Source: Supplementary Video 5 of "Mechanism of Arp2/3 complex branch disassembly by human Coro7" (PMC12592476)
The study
The authors use purified proteins to test how human Coro7, a coronin-family protein, and pieces of it act on the Arp2/3 complex and on actin filament branches. Full-length Coro7 has two β-propeller domains (β1, β2) and a C-terminal CA region.

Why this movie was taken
It is one of a set filmed without Coro7 or with different Coro7 constructs. Here the construct is β1β2, the two propellers without the CA region (concentration not given for this movie). There are no cells: fluorescently labelled rabbit muscle actin filaments are tethered in a flow cell, carry branches made with Arp2/3 complex and N-WASP WCA, and are imaged by TIRF microscopy. Single panel; one long magenta line with short cyan segments, probably the mother filament and its branches, though the text does not give the colour key. Buffer flow rises from 25 to 200 µL/min at 290 s, raising the estimated force on a roughly 2 µm branch from about 0.05 to 0.45 pN. One frame every 20 s, clock 0 to 1560 s; scale bar 2 µm.

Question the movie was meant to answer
How do the branches behave over time with β1β2 present, before and after the flow change?

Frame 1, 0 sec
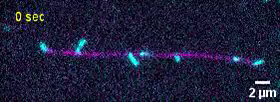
The system is a minimal branched actin network built from purified parts. Arp2/3 complex, switched on by N-WASP WCA, binds the side of a mother filament and nucleates a daughter at about 70°. The complex stays at the junction, capping the daughter's pointed end while its barbed end grows away. In other work, junctions weaken as Arp2/3 releases phosphate after ATP hydrolysis, and pulling forces speed debranching. Coronins can also act on branches, so the experiment asks what the two Coro7 propellers do without the CA region, first under slight drag and then at roughly ninefold higher force.

At the start the construct is intact: a mother filament nearly 30 µm long carries about seven daughter-labelled segments. Two, each about 2 µm long, stand clearly off its side and lean toward the same end, which fits Arp2/3 geometry and suggests that end is barbed. Shorter spots on or beside the mother are probably young branches or ones lying along it. The segment in line with the mother at that presumed barbed end could instead be the mother's own growth in newer actin, and the one at the opposite end is also ambiguous. A single frame cannot yet show whether β1β2 stabilises, weakens or ignores the junctions.

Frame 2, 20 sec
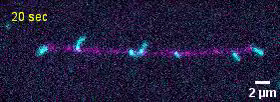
All seven daughter-labelled segments stay attached, so no debranching occurs in these 20 s under low flow. The daughters are instead swivelling about their junctions, driven by thermal motion while the buffer drags on them weakly. The compact spot near the middle of the mother and the one near its presumed barbed end now project clearly, at about 1.5–2 µm, while the long central branch has shrunk to a spot. Rapid growth is unlikely, because other daughters do not lengthen and one appears to shorten. More likely, the branches rotate in and out of the image plane as the mother twists or the Arp2/3 junctions flex. My suggestion that the short spots were young branches therefore probably fails for at least these two.

Both newly visible branches lean toward the same end as before, supporting the mother's assigned polarity. The two end segments tilt differently but remain connected. Junction survival over one interval cannot yet reveal an effect of β1β2.

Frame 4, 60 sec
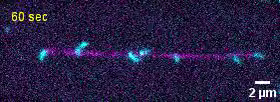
Every daughter-labelled segment is still attached, so the junctions have held through 60 s of low flow while the branches keep swivelling. The daughter nearest the presumed barbed end shows this best. It swings across the mother to the opposite side at 40 s and is back by 60 s, with its base in place and its lean still toward that end. An intact Arp2/3 junction could allow this if the mother twists locally about its axis, or if the junction itself flexes. Neighbouring daughters do not flip with it, so the whole mother is probably not rolling as a rigid rod.

The central daughter that had shrunk to a spot projects to nearly 2 µm again and then foreshortens, supporting rotation over loss or regrowth of actin. Its partner now lies closer to the mother. The dimmer barbed-end segment has probably tilted out of the evanescent field.

With no debranching yet, β1β2 is clearly not stripping branches within seconds, but stabilisation and no effect remain indistinguishable.

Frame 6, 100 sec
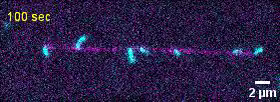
All seven daughter-labelled segments remain joined to the mother at 100 s, so low flow has still caused no visible debranching. The movement is again swivelling about fixed bases. In the central pair, one daughter swings from lying obliquely along the mother to nearly perpendicular, close to the roughly 70° Arp2/3 angle, as expected if it rolled into the image plane. Its partner, less than 2 µm away, projects about 2 µm to one side at 80 s, then appears shorter on the opposite side by 100 s. Such different motions over so short a distance argue against rigid rolling of the mother and favour junction flexing, although local twisting may contribute.

The barbed-end segment is bright again, supporting the earlier tilt explanation over actin loss. The opposite end segment pivots until it leans like the other daughters, so it may be a branch near the pointed end. β1β2's effect remains unresolved without debranching or a control.

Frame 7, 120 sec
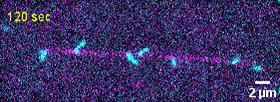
The mother filament is now swinging sideways like a streamer while all seven daughter-labelled segments stay attached. Everything in view, including a separate background spot, shifts by about 0.4 µm, which is stage drift. Relative to that spot the presumed pointed end barely moves, but displacement grows steadily along the filament to roughly 0.9 µm at the presumed barbed end. This suggests the filament is held near its pointed end and its far end is free or loosely tethered, with weak drag extending it and thermal motion bending it. The branches are carried along with their bases in place, as intact Arp2/3 junctions require.

In the central pair, one daughter tilts further toward the free end while its partner swings back across the mother and projects longer again, so its earlier shortening was foreshortening.

One caution on my polarity argument: if flow runs toward the free end, drag could also sweep flexible branches that way, so their shared lean is weaker evidence for the barbed end than I implied. Survival to 120 s still cannot separate stabilisation by β1β2 from no effect.

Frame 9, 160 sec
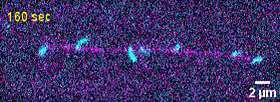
All seven daughters are still joined to the mother at 160 s, so the Arp2/3 junctions keep holding under low flow while the network fluctuates thermally. The mother's free end swings back by roughly 1–1.5 µm at 140 s, then partly out again. Its sideways excursion was therefore reversible bending, not a tether progressively giving way.

Around the middle, the short daughter crosses to the mother's other side by 160 s. The smaller member of the central pair folds down along the mother and dims, probably tilting partly out of the evanescent field; it is not lost. Its longer partner stays bright and nearly perpendicular.

The daughter nearest the presumed pointed end now looks hooked toward the free end, and the long central one curves slightly the same way. Weak drag could bend 2 µm filaments like this, but so could thermal motion. If drag is responsible, shared lean becomes still weaker evidence of polarity. β1β2's effect remains unresolved.

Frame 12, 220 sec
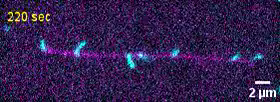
The Arp2/3 junctions survive another minute of low flow: all seven daughters remain attached at 220 s and keep moving on fixed bases. The smaller member of the central pair unfolds to nearly 2 µm at 180 s, then foreshortens and dims again with its base still on the mother, supporting reversible tilting over filament loss.

The segment at the presumed pointed end swings across the mother by 180 s and stays there, leaning slightly away from the free end. That argues against drag dictating every segment's lean and makes its identity as an ordinary branch uncertain again. At the opposite end, the last segment now sits beside the mother's tip instead of in line with it, so it is more likely a branch than the mother's own growth.

The whole mother shifts sideways by about 0.5 µm, perhaps stage drift, so it gives little information about tethering. Junctions have yet to face the higher force, and β1β2's effect remains unresolved.

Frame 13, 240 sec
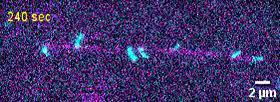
The Arp2/3 junctions still hold at 240 s: all seven daughters remain on the mother, so the last 20 s of low flow added only thermal swivelling. The smaller member of the central pair, dim and foreshortened at 220 s, again projects about 1.5 µm. Its base is fixed, confirming that it had only tilted. It now lies nearly parallel to its partner on the same side, both leaning toward the free end at angles close to those expected for Arp2/3 branches, though drag may contribute.

The pointed-end segment swings back across the mother and leans with the others, so its odd orientation at 220 s was transient and weak evidence against it being a branch. The free-end segment again lies almost in line with the mother's tip, so my preference for a branch there was too strong.

Most of the mother shifts sideways by about 0.5–0.8 µm, which could be filament bending, stage drift or both. β1β2's effect remains unresolved before the force increase at 290 s.

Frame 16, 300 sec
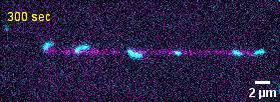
The roughly ninefold higher drag has pulled the network taut, and one Arp2/3 junction has failed. Through 280 s all seven daughters remain attached and swivelling. By 300 s, about 10 s after the flow increase, the mother is nearly straight and the branches fold toward its free end, the two nearest the presumed pointed end curving over from their bases. This supports anchoring near that end and flow toward the free end, so branch lean now reports drag more than polarity. The sharper look of the filaments is not good evidence for suppressed thermal motion, because the background haze of the preceding frames clears at the same time.

The smaller member of the central pair, clear at 280 s, is gone, while its longer partner remains. Its base lay about 1.5 µm downstream of its partner's, so if it were still attached and swept downstream it would reach more than 1 µm past its partner's tip. No daughter signal extends there, and the remaining daughter is no brighter, so overlap does not explain the loss. Debranching within seconds of the flow change, driven by force, is the best reading; chance timing cannot be excluded for one event.

The other six segments survive the first seconds of higher force. One loss cannot reveal whether β1β2 changes junction strength.

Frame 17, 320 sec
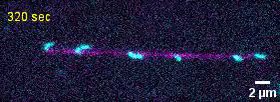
The six remaining Arp2/3 junctions carry the higher drag for another 20 s without a visible failure, each daughter keeping its place along the mother at 320 s. The smaller member of the central pair has not returned, and the mother just beyond its partner's tip, where it should trail, carries no daughter signal. Its earlier disappearances were brief tilts with the base still visible, so this second consecutive absence confirms debranching.

The mother stays nearly straight but swings about its presumed pointed end, which barely moves while the free end shifts sideways by roughly 0.6 µm. That fits a filament anchored near one end and stretched by flow, with small fluctuations remaining. The daughters still trail toward the free end, and the two nearest the anchor stay bent over from their bases. The short middle daughter and the one just before the free end tilt slightly farther off the mother, so drag has not completely frozen them. About 30 s at high force is too short to judge β1β2's effect.

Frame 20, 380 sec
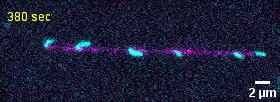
The six remaining daughters withstand another minute of higher drag, so there is no new debranching about 90 s after the flow increase. Their bases keep their spacing along the mother while their tips trail downstream. The long central daughter shows the load well: by 360–380 s it leaves the mother steeply, then curves toward the free end, as expected if the Arp2/3 junction holds the base while flow bends the filament.

Its smaller partner does not reappear. The survivor looks a little broad, but its length and signal match those of the other 2 µm daughter and its tip ends about 2 µm from its own base, so it is a single filament and not two pressed together by flow.

The mother is somewhat dimmer between this daughter and the short one downstream, probably because that stretch is unevenly labelled or lies slightly higher in the evanescent field. It has not been severed: signal continues through it, and the downstream part stays aligned at the same distance instead of washing away. Continued survival shows that β1β2 does not cause rapid wholesale debranching here, but stabilisation cannot be judged without the control.

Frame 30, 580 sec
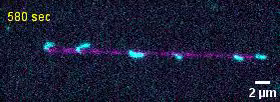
The six remaining Arp2/3 junctions keep holding under the higher drag: every daughter is at its place along the mother at 580 s, after about 290 s of strong flow, matching the time spent at low flow. Force alone is therefore not clearing the branches quickly, but small numbers and no control still prevent saying that β1β2 stabilises them.

The main motion is a brief rotation of the downstream two-thirds of the network. At 540 s the short middle daughter and the one just before the tip both lie on the mother's other side; by 560 s they swing out further and the long central daughter has crossed with them, while the two near the anchor keep their sides. By 580 s all three have returned. Crossing together over some 14 µm suggests thermal twisting of the less constrained downstream mother, with twist held near the anchor. Coincident independent flexing of three junctions is less likely.

The mother's dimmer stretch beyond the central daughter stays dimmer but continuous, which fits uneven labelling and not severing.

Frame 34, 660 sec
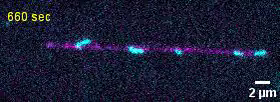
The Arp2/3 junction nearest the presumed pointed end has now failed, the second debranching event. Its daughter is still bright and about its usual length at 600 s, about 310 s after the flow increase. By 620 s it is gone, and it stays absent through 660 s. Loss of the whole segment within one 20 s interval fits detachment at its base and washing away, better than gradual depolymerization. Bleaching is unlikely because neighbouring daughters stay bright. Breakage very near the base cannot be excluded.

The mother's end remains in place, so this segment was most likely a side branch, and it was not what anchored the filament.

The five other daughters persist. The one just before the tip crosses the mother by 620 s, and the short middle one at 640 s. This staggered swivelling weakens my earlier idea of coordinated twisting and favours junction flexing or local twist.

β1β2 therefore does not make junctions unbreakable, but the long delay cannot be interpreted without the control.

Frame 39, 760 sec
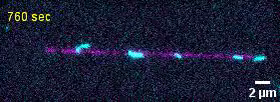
The five remaining Arp2/3 junctions hold for another 100 s of high drag, so no further daughter is lost by 760 s, about 470 s after the flow increase. The segment lost at 620 s does not return, which rules out a brief tilt. No new daughter grows at its site. In other work mammalian Arp2/3 usually stays on the mother when a branch leaves and can regrow one if actin monomer is supplied (PMC10816697), so the bare site shows only that regrowth did not happen, not whether the complex left too.

The surviving daughter nearest the anchor still shows the load: by 740–760 s it leaves the mother steeply and then bends downstream, as expected if Arp2/3 holds the base while flow pulls the free length. The short middle daughter and the two near the free end make only small tilts about fixed bases.

The whole assembly shifts sideways by about 0.6 µm, together with a separate background spot, so this is stage drift and not filament movement. Some similar earlier shifts of the whole mother were probably drift too.

Loss is evidently sporadic and not a rapid cascade, but without the control this cannot be credited to β1β2.

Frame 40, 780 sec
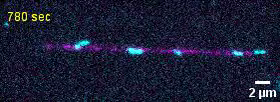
The Arp2/3 junctions hold through another 20 s of high drag: all five remaining daughters keep their places along the mother at 780 s, about 490 s after the flow increase.

The whole assembly shifts sideways by about 0.5 µm, and the background spot moves with it, so this is again mainly stage drift. Relative to the mother, only small movements remain. The central daughter lies more nearly parallel to the mother, and the segment at the free end tilts slightly toward the other side, by a few tenths of a micrometre. These changes fit thermal swivelling of filaments that flow keeps pointed downstream, and they do not suggest that the junctions are weakening.

No daughter shortens clearly, so there is no sign of depolymerization either. With two losses so far, survival still cannot be credited to β1β2 without the control.

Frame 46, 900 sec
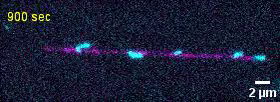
The five remaining Arp2/3 junctions hold through another 120 s of high drag, to about 610 s after the flow increase, while the downstream mother filament probably twists back and forth about its axis. The short middle daughter and the one just before the tip, about 8 µm apart, cross the mother together: to one side at 800 s, back by 820 s, across at 860 s, back at 880 s and across again at 900 s. The two daughters nearer the anchor keep their sides.

Repeated matched crossings are hard to explain by independent junction flexing, so I withdraw my 660 s preference for it, although that earlier staggered crossing shows the coupling is imperfect. The downstream mother also shifts slightly opposite to these daughters, as rolling under uneven drag could produce. Twist usually seems to fade out upstream of the short middle daughter. The central daughter did cross with the others at 560 s, so there is no fixed barrier between them, and twist that grows with distance from the anchored end would be enough.

No daughter clearly shortens, and β1β2's contribution still needs the control.

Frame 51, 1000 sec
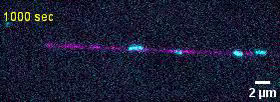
The Arp2/3 junction of the daughter nearest the anchor has probably failed, leaving four daughters about 710 s after the flow increase. That daughter stays bright, full length and bent downstream through 980 s, then is absent at 1000 s. Sudden loss of the whole segment fits detachment and washout better than depolymerization. The mother remains continuous at its site, so it was not severed there. One frame of absence cannot fully exclude tilting out of the evanescent field.

In the same interval the central daughter crosses the mother, while the short middle daughter and the one before the tip, which lay on the other side at 980 s, cross the opposite way. That is what rolling of the mother about its axis would produce. Possibly the lost branch, through drag or surface contact, had been restraining this twist upstream.

The central daughter also looks thinner and about a fifth dimmer. Losing a hidden partner of similar length would roughly halve its signal, so a change in tilt as it rolls over explains this better. β1β2's contribution still needs the control.

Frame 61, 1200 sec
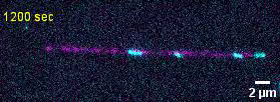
The four remaining Arp2/3 junctions hold through another 200 s of high drag, to about 910 s after the flow increase. The daughter that vanished at 1000 s never reappears, so tilting out of the evanescent field is now very unlikely and detachment with washout is the best reading.

The survivors stay at fixed positions on the mother and trail downstream. The central daughter keeps its length of about 2 µm but rocks across the mother, over to the other side at 1140–1160 s, back at 1180 s and nearly along it by 1200 s, while the short middle daughter and the one before the tip mostly keep their sides. Because they do not cross in step, rolling of the whole mother, which I proposed at 1000 s, now looks less general; local twist or junction flexing also contributes.

The free-end segment dims slightly at 1140–1160 s and is back to its usual brightness by 1180 s, as expected if it tilts briefly away from the surface; it is not bleaching or shortening. Losses remain well spaced in time, but β1β2's contribution still needs the control.

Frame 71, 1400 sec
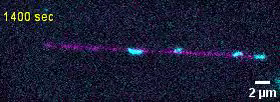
The four remaining Arp2/3 junctions hold through another 200 s of high drag, to about 1110 s after the flow increase, and none of the daughters shortens clearly. The central daughter starts on one side of the mother at 1240 s, crosses by about 1280 s, and then stays there. The short middle daughter crosses at 1300–1320 s, returns by 1340 s and crosses again at 1380–1400 s. The one before the tip goes with it at 1320 s, back at 1340 s and across again by 1380–1400 s, lagging only at 1300 s.

The two downstream daughters are therefore still largely coupled, as they were before 1000 s, while the central one is not: it lies opposite them at 1240, 1320 and 1400 s but shares their side at 1340 s. Twist is probably transmitted along the downstream mother but only partly past the short middle daughter, with junction flexing added to it.

Four of the seven segments now outlast far more high-force time than low-force time, yet without the control this could be β1β2 stabilisation or simply slow debranching.

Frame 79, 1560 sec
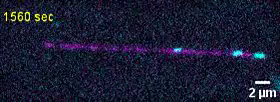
The Arp2/3 junction of the long central daughter has now failed, leaving three daughter-labelled segments about 1270 s after the flow increase. This daughter is bright and about 2 µm long at 1440 s, absent by 1460 s and never returns. Its abrupt, complete loss without visible shortening fits detachment and washout. The mother continues through the site, so it was not severed. No filament is uncovered there, as expected if its smaller partner had already detached at 300 s.

All four losses are in the anchored half, while the three survivors lie toward the free end. Probably the lost daughters, several of them longer, felt more drag, and mother tension is highest near the anchor; with so few events this could be chance. The last segment may also be mother growth and not a branch.

With β1β2, debranching is sporadic and spread over some 20 minutes of high force. Only comparison with the no-Coro7 and other construct movies can tell whether β1β2 slows, speeds or ignores it.

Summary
Arp2/3 complex, activated by N-WASP WCA, anchors each daughter filament by its pointed end to the side of a mother filament, so branch lifetime depends on that junction. Here a mother nearly 30 µm long carried seven daughter-labelled segments in the presence of β1β2. Through 280 s of weak flow none was lost. The daughters swivelled about fixed bases and sometimes seemed to shorten as they tilted. After flow rose at 290 s, the mother straightened and the daughters trailed toward its free end. The smaller member of the central pair was lost by 300 s; the place where it should have trailed was empty, so its neighbour was not hiding it. Further losses followed at the anchored end by 620 s, at the next site by 1000 s and at the centre by 1460 s. Each daughter vanished within one 20 s interval without visible shortening, favouring detachment over depolymerization. Three segments remained at 1560 s, and the mother was never severed.

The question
Partly answered. With β1β2, branches survive weak flow (0–280 s) and then leave sporadically under higher force, four of seven in about 1270 s, roughly 10, 330, 710 and 1170 s after the step. β1β2 neither strips branches rapidly nor makes them permanent. Force dependence is only suggested: the high-force loss rate, applied to the low-flow period, predicts only one or two losses, so seeing none could be chance. The study's companion example movies help. With full-length Coro7, all seven branches present just before the step are gone within about 65 s, and with β2CA every clear branch on the mother is gone within about 280 s. Without Coro7, branches instead leave sporadically and several outlast some 1000 s of high flow; with CA alone the two branches leave about 25 and 850 s after the step. The β1β2 movie therefore looks like the no-Coro7 one, giving no sign that the propellers alone speed debranching. One movie per condition, with different branch numbers and lengths, cannot exclude a modest stabilising or weakening effect; that needs many filaments with matched nucleotide state and protein concentration.

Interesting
1. The short middle daughter and the one before the tip, about 8 µm apart, cross the mother together repeatedly (540–560, 800–900, 1320 and 1380–1400 s), and the central daughter joins them at 560 s, so the mother may twist and pass torque along itself. Moderately sure it twists; coupling weakens toward the anchor, and junction flexing contributes. Test with faster imaging of sparsely marked mothers and different tethers.

2. All losses lie in the anchored half. Longer daughters may feel more drag, or mother tension, highest near the anchor, may weaken junctions. Low confidence: there are few events, and the last segment may be mother growth. Test by relating lifetime to branch length and position across many filaments, and by reversing the anchored end.

3. Daughters leave their bases steeply, then bend downstream (360–380 s, 740–760 s), so the junction seems to resist rotation while the filament bends. Moderately sure of the bending, less of the cause, since surface contact could contribute. Test by measuring base angle against flow rate, with and without β1β2.

